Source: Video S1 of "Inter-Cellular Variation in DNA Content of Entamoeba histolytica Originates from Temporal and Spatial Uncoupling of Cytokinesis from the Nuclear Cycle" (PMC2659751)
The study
The authors examine DNA content, nuclear microtubule structures and cell division in axenically grown trophozoites of the protist parasite E. histolytica, strain HM-1:IMSS, using DNA measurements, immunofluorescence, cell sorting and live imaging.

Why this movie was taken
It is one of the real-time recordings of cytokinesis. Trophozoites were allowed to adhere to a plastic culture dish at 37°C under 5% CO2, and the medium was replaced with fresh growth medium, which was used to induce division events. No genetic change or drug treatment is mentioned. Single panel, phase contrast with a 20× objective, grey scale; there is no fluorescent marker. Images were taken at about 1 s intervals; the printed clock runs from 00:00:00.00 to 00:02:47.67 (about 168 s, 170 frames). Scale bar 20 µm. The paper calls the thin connection between the two parts of a dividing cell the cytoplasmic bridge. Other amoebae are also in the field.

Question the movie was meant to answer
What happens over time to the two parts of a dividing amoeba and to the connection between them, and what do nearby cells do?

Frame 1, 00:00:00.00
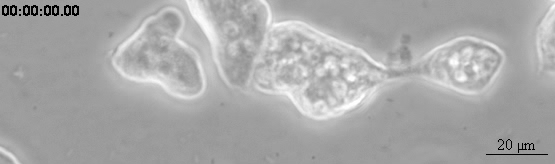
The dividing trophozoite is already late in cytokinesis: its cytoplasm is split into two unequal bodies joined only by a cytoplasmic bridge roughly 13 µm long and a few micrometres wide. Both bodies taper into the bridge, which suggests it is under tension, though one frame cannot show who is pulling. The larger body, about 40 µm long, and the smaller, under 30 µm, are packed with vesicles and vacuoles, as expected in a cell that feeds constantly by endocytosis.

*Entamoeba* trophozoites crawl by actomyosin contraction and cytoplasmic flow into pseudopods. Their mitosis is closed, with microtubules inside the nucleus, so cytokinesis probably relies on cortical actomyosin plus traction as the daughters crawl apart. In other work, the final cut often depends on that pulling, can fail and leave multinucleate cells, and in *E. invadens* is sometimes helped by a neighbouring "midwife" amoeba.

The recording tests whether this bridge breaks, persists or is withdrawn, and whether neighbours matter. One amoeba is already pressed against the larger body, on the side away from the bridge, and another lies just beyond it; contact alone does not show assistance. A ring about 5 µm across in the touching amoeba could be a nucleus or a vacuole. Without a DNA label, the nuclei in each half cannot be counted.

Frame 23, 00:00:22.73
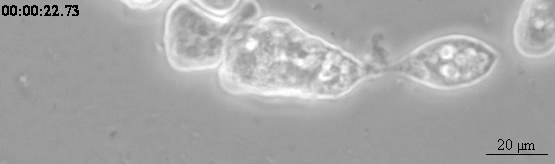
The larger body is now crawling away from its partner and hauling the bridge and smaller body after it. Its far end advances about 12 µm as a broad lobe spreads with a clearer rim, while the bridge moves about 8 µm the same way. The smaller body's outer tip follows by only 2-3 µm, and that body lengthens and narrows into a spindle. This supports tension, with the larger body doing most of the pulling and the smaller probably held back by its adhesion to the plastic. The bridge thins, especially beside the smaller body, but stays continuous, so cytokinesis is incomplete.

The neighbours exchange places. The amoeba that was touching pulls away from the larger body's front and has almost left the field by 22 s, while the other extends a pseudopod at about 11 s and makes broad contact by 15-19 s. A third approaches the smaller body without touching it. None reaches the bridge, so midwife-like help is not shown; the traction seems to come from the dividing cell.

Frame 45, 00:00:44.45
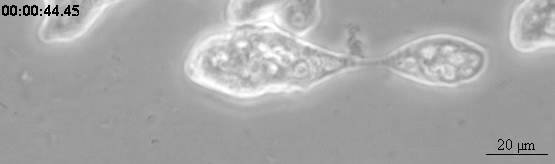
The larger body keeps towing the rest of the cell, and the bridge is drawn into a thinner, more even strand about 11 µm long without breaking. Its leading end advances about 11 µm, the bridge 5-8 µm and the smaller body's outer tip 3-4 µm, so the traction is still lopsided. That tip changes from pointed to blunt, probably as an adhesion at the trailing end lets go, which would ease the tension and may help the bridge survive.

At the larger body's front, a clear cap swells between 37 and 41 s with an inner contour behind it, then granular cytoplasm fills much of it by 44 s. This fits bleb-driven advance, known in *E. histolytica* [PMC11302856]: pressure pushes out cytoplasm-poor membrane, and endoplasm follows.

The contacting neighbour slides off this front onto the flank. From about 40 s a second lobe, probably its new pseudopod although the join lies outside the field, comes down on the flank nearer the bridge and stops roughly 10 µm short. The front then advances into the vacated space, so contact may have been limiting it; assistance remains undemonstrated.

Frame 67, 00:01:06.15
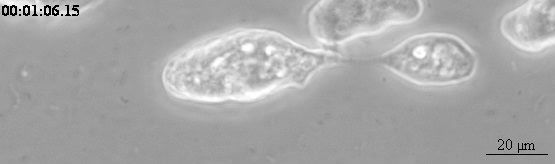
The larger body is still towing, and the bridge is now stretched into a fainter, hair-thin thread about 14 µm long that remains continuous as far as phase contrast can resolve. The pull comes in steps: the larger body's front gains about 7 µm, mostly between 51 and 59 s, then stalls. As it stalls, the smaller body draws in its outer tip by about 2-3 µm and becomes rounder, so its trailing adhesion is probably yielding late to tension already built up. A spur stays fixed on the larger body's rear flank as the body slides forward, probably marking a retained adhesion. Its vacuoles shift and deform, consistent with streaming endoplasm.

The neighbour now reaches the bridge's base at 48-55 s, then crawls past alongside the thread toward the smaller body. It does not visibly wedge through or sever the bridge. Thinning overlaps both its passage and the towing, so midwife-like help is possible but unproven.

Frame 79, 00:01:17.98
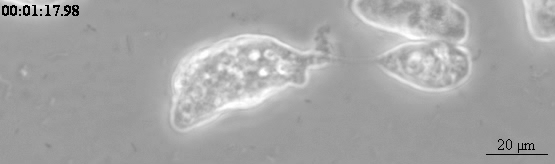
The larger body stops towing and repolarizes, leaving the bridge as a thread still about 15 µm long. Its old front draws back 2-3 µm while a new front pushes out sideways by about 10 µm. A clear bulge lifts off the front flank from about 70-72 s, shows a contour behind its rim at 74 s, and fills with granular endoplasm by 76-78 s. This repeats the bleb-driven advance seen earlier, probably where the cortex weakened or detached. The rear spur barely moves, so the back of the cell is probably still anchored.

The neighbour crawls off the bridge and from about 70 s presses along the smaller body's flank. That body shifts about 2 µm away from it and 1-2 µm toward its partner, probably from the push plus residual tension. The neighbour's departure re-exposes a ragged strand at the larger body's end of the bridge. The strand has been there since the first frame and was pressed down while the neighbour passed, so it is not a product of this contact; it may be uroid-associated membrane or captured debris. The thread outlasts the neighbour's passage, so this neighbour did not sever it.

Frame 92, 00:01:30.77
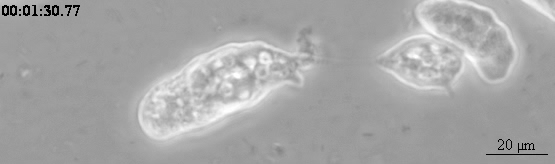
The larger body commits to its new front and resumes hauling on the bridge, so the earlier halt was a pause for reorientation. Its new lobe advances about 11 µm, fairly steadily until it slows near 89 s, and widens as vesicle-rich endoplasm streams in. A ring enters with the flow at 82-84 s, either a nucleus or a vacuole. The lobe's narrow neck then smooths out, so the pseudopod becomes the cell's main axis.

The rear follows: the bridge's base draws in about 5 µm, while the adjacent spur barely moves and probably remains anchored. The thread lengthens to roughly 19 µm and fades. It now resolves into two faint parallel lines about 2 µm apart, either two strands or the edges of one flattened band, so the bridge may not be a single hair-like thread. Neither end recoils and the smaller body's inner tip stays fixed, so the link still bears tension and abscission is not shown.

The smaller body's outer end draws in 2-3 µm, leaving a short spike, probably a retraction fibre. The neighbour curls around that outer end, away from the bridge, so this further thinning proceeds without its contact there.

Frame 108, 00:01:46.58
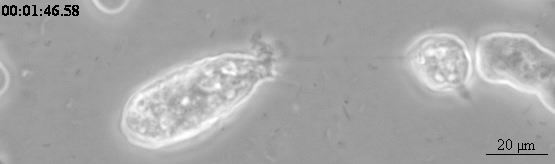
The bridge suddenly stops carrying load: between 92.7 and 93.7 s both bodies spring back from it together. In that one second the smaller body's inner tip, fixed for the previous 15 s, jumps back 3-4 µm and the larger body's bridge end jumps about 2 µm. Simultaneous recoil at both ends points to failure in the link they share, because a lost adhesion under one body would probably not release both. The neighbour lies against the smaller body's outer end at that moment, not at the bridge.

Slower retraction follows. The smaller body rounds up and its inner tip retreats 8-10 µm in all, while the larger body's bridge end withdraws about 12 µm and its front gains only 5-6 µm. The anchored spur holds until about 100 s, then pulls in, probably as its adhesion fails.

The paired lines vanish with the recoil. From about 99 s a single faint straight line again spans the gap, which reaches roughly 40 µm. Most of the cytoplasmic bridge has probably failed, leaving a thin membrane tether that was first slack and then drew tight, or residue on the plastic; full scission is not shown.

The neighbour throws out clear lobes that fill with granules, crawls away and has separated by 106 s. It may have tugged the smaller body's outer edge about 3 µm outward, but that shift comes mostly after the recoil.

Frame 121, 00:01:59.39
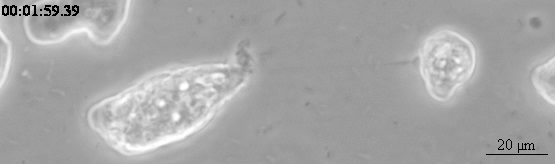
The two bodies now move as independent cells, but a thin tether probably still joins them. The larger body crawls steadily, its front gaining about 11 µm and its bridge end following by 8-9 µm, so the gap reaches about 55 µm. Its leading edge redirects near 117 s through a fresh side lobe. The ragged strand travels with its rear, which favours attached uroid material over debris fixed to the plastic.

The smaller body drifts 1-2 µm away and rounds up. A dark nub remains at its bridge end, with the thread trailing from it. The thread is distinct only for about 10 µm beside this body, but a fainter straight continuation spans the gap to 119 s. As the larger cell turns aside, the far end of that line shifts about 4 µm in the same direction while the near end holds. Residue stuck to the plastic would not do this, so a membrane tether attached at both ends is likelier. The rounded cell then pushes out a clear side bulge of about 3 µm from about 117 s, perhaps a bleb and the start of its own motility.

The former neighbour leaves. Another amoeba extends about 16 µm toward the larger body, then retracts that tip and branches sideways without contact.

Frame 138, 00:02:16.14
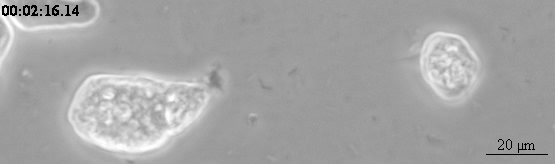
The two bodies keep separating without help from neighbours, and their last visible link fades out. The faint thread still points across the gap toward the larger body's rear until about 122 s, and about 16 µm of it remains beside the smaller body at 129-130 s. Within the next 3-5 s only a stub of 4-6 µm is left, with the gap near 65 µm. The tether has probably parted or fallen below what phase contrast can show; no break or recoil is resolved.

The larger body's front gains 6-7 µm, while its rear, still carrying the ragged strand, comes in about 10 µm. The cell therefore shortens and broadens as rear contraction probably drives endoplasm forward. A small lobe bulges beside a notch in the front at 130 s and merges into a smooth edge by 136 s. From about 133 s a crease crosses the rear third, more likely a cortical fold or contraction than a new cleavage.

The smaller body's side bulge fills with granules and merges into a broader outline by about 125 s. The cell stays almost in place, so that bulge did not start migration.

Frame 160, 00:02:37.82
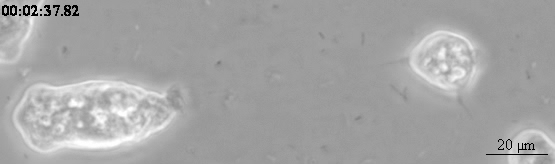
The two bodies go on acting as separate cells: the larger migrates persistently while the smaller makes only local shape changes. A lobe low on the larger body's front takes over at about 140-143 s. The front then gains about 18 µm and slows somewhat after 147 s, while the rear follows steadily by 13-14 µm, so the cell stretches modestly into a streamlined form. The rear crease smooths out by about 151 s, supporting contraction or folding over a second cleavage. The ragged strand stays with this rear, as expected of attached uroid material.

The smaller body pulls in one flank by about 2 µm, exposing a thin process from about 147 s, probably a retraction fibre. At 151-154 s its bridge-facing edge advances 2-3 µm along the stub. Residual tension could explain this, but local protrusion seems likelier because the stub does not follow the larger cell. No thread is visible across the roughly 75 µm gap, so scission is likely, although its moment was never resolved. A newly arriving amoeba touches neither body.

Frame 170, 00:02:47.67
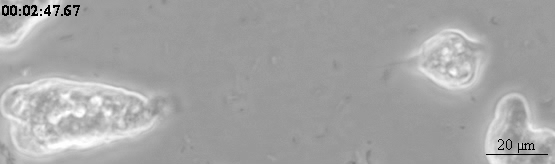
The two bodies end the recording as separately behaving cells. The larger one's front splits into two lobes with a notch between them from about 161-165 s. The leading lobe then swells with a clear rim and an inner contour, again bleb-like, while vesicles still stream forward. The front is seen to gain only about 4 µm before it meets the edge of the field, so this is a lower limit. Its rear, still carrying the ragged strand, follows by 5-6 µm.

The smaller body moves 2-3 µm away from its partner, mostly after 162 s, reversing its earlier advance. Its bridge end tapers into the stub, whose far end hardly moves, so the stub is probably stuck to the plastic. The flank fibre disappears by about 165 s, probably released or retracted, and a small corner juts from the outer side, probably local protrusion.

The new arrival extends a lobe about 12 µm but stops roughly 10 µm short. With a gap over 80 µm and no visible thread, separation probably came from the dividing cell's own traction; midwife-like help remains unproven and the final break unseen.

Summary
*E. histolytica* mitosis is closed, and cytokinesis probably combines cortical actomyosin contraction with traction from daughters crawling on the plastic. Here a trophozoite already in late cytokinesis consists of two unequal bodies joined by a cytoplasmic bridge about 13 µm long (0 s). The larger body crawls away in pulses, probably by bleb-driven advance as clear lobes swell and then fill with granular endoplasm. It tows the smaller body, which is probably held back by adhesion, and the bridge thins to a faint thread by 66 s. The larger body pauses and repolarizes at about 70-78 s, then hauls again, stretching the thread to about 19 µm at 91 s, when it appears as two faint parallel lines. Between 92.7 and 93.7 s both bodies recoil from the bridge together, by 3-4 and about 2 µm, so the link abruptly stops carrying load. A single faint line, probably a residual membrane tether, spans the gap from about 99 to 122 s and shrinks to a stub by about 134 s. The larger body migrates on while the smaller rounds up and stays nearly in place; they end over 80 µm apart.

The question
The movie answers this largely. The two parts crawl apart unequally, and their bridge stretches, thins and fades (0, 66 and 91 s). Separation looks stepwise: sudden mechanical failure at about 93 s, then a thin tether whose far end shifts with the larger cell until it fades at about 122-134 s. A gap of over 80 µm with only a stub on the smaller body (168 s) makes complete scission likely, but no frame resolves the final break. Distance alone would not prove it: in the same study's movie of aborted cytokinesis, two parts about 90 µm apart are still joined by a visible thread. One neighbour leaves the larger body's front, reaches the bridge base at 48-55 s, passes alongside the thread, then presses on the smaller body from about 70 s and departs by 106 s. The bridge fails more than 20 s after it left the bridge, while it lies against the smaller body's far end, so it did not cut the bridge. In the study's helper-cell movie, by contrast, an amoeba crawls across the connection itself. Earlier weakening or tugging remains possible here; midwife-like help is not demonstrated.

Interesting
1. The daughters differ roughly threefold in projected area, and only the larger migrates persistently. Division may partition cytoplasm or motility machinery unequally. I am confident of the asymmetry, though spreading affects area, but unsure of its cause. Volume imaging with DNA and F-actin labels, then tracking both daughters, would test this.

2. Ragged material lies beside the bridge at 0 s and later travels with the larger body's rear to 168 s. It is therefore not first shed at separation. It may be uroid-associated membrane or captured debris; attachment is likely, identity unknown. Surface lectin and membrane labels, or electron microscopy, could distinguish them.

3. The bridge seems to fail in two steps, with both ends recoiling within one second at about 93 s yet a faint line spanning the gap afterwards. The recoil is clear; that the line is a membrane tether is likely because its far end swings with the larger cell, but whether it holds cytoplasm is unknown. Faster imaging with membrane and cytoplasmic labels, bleaching one half, would show when exchange ends and when the membrane parts.

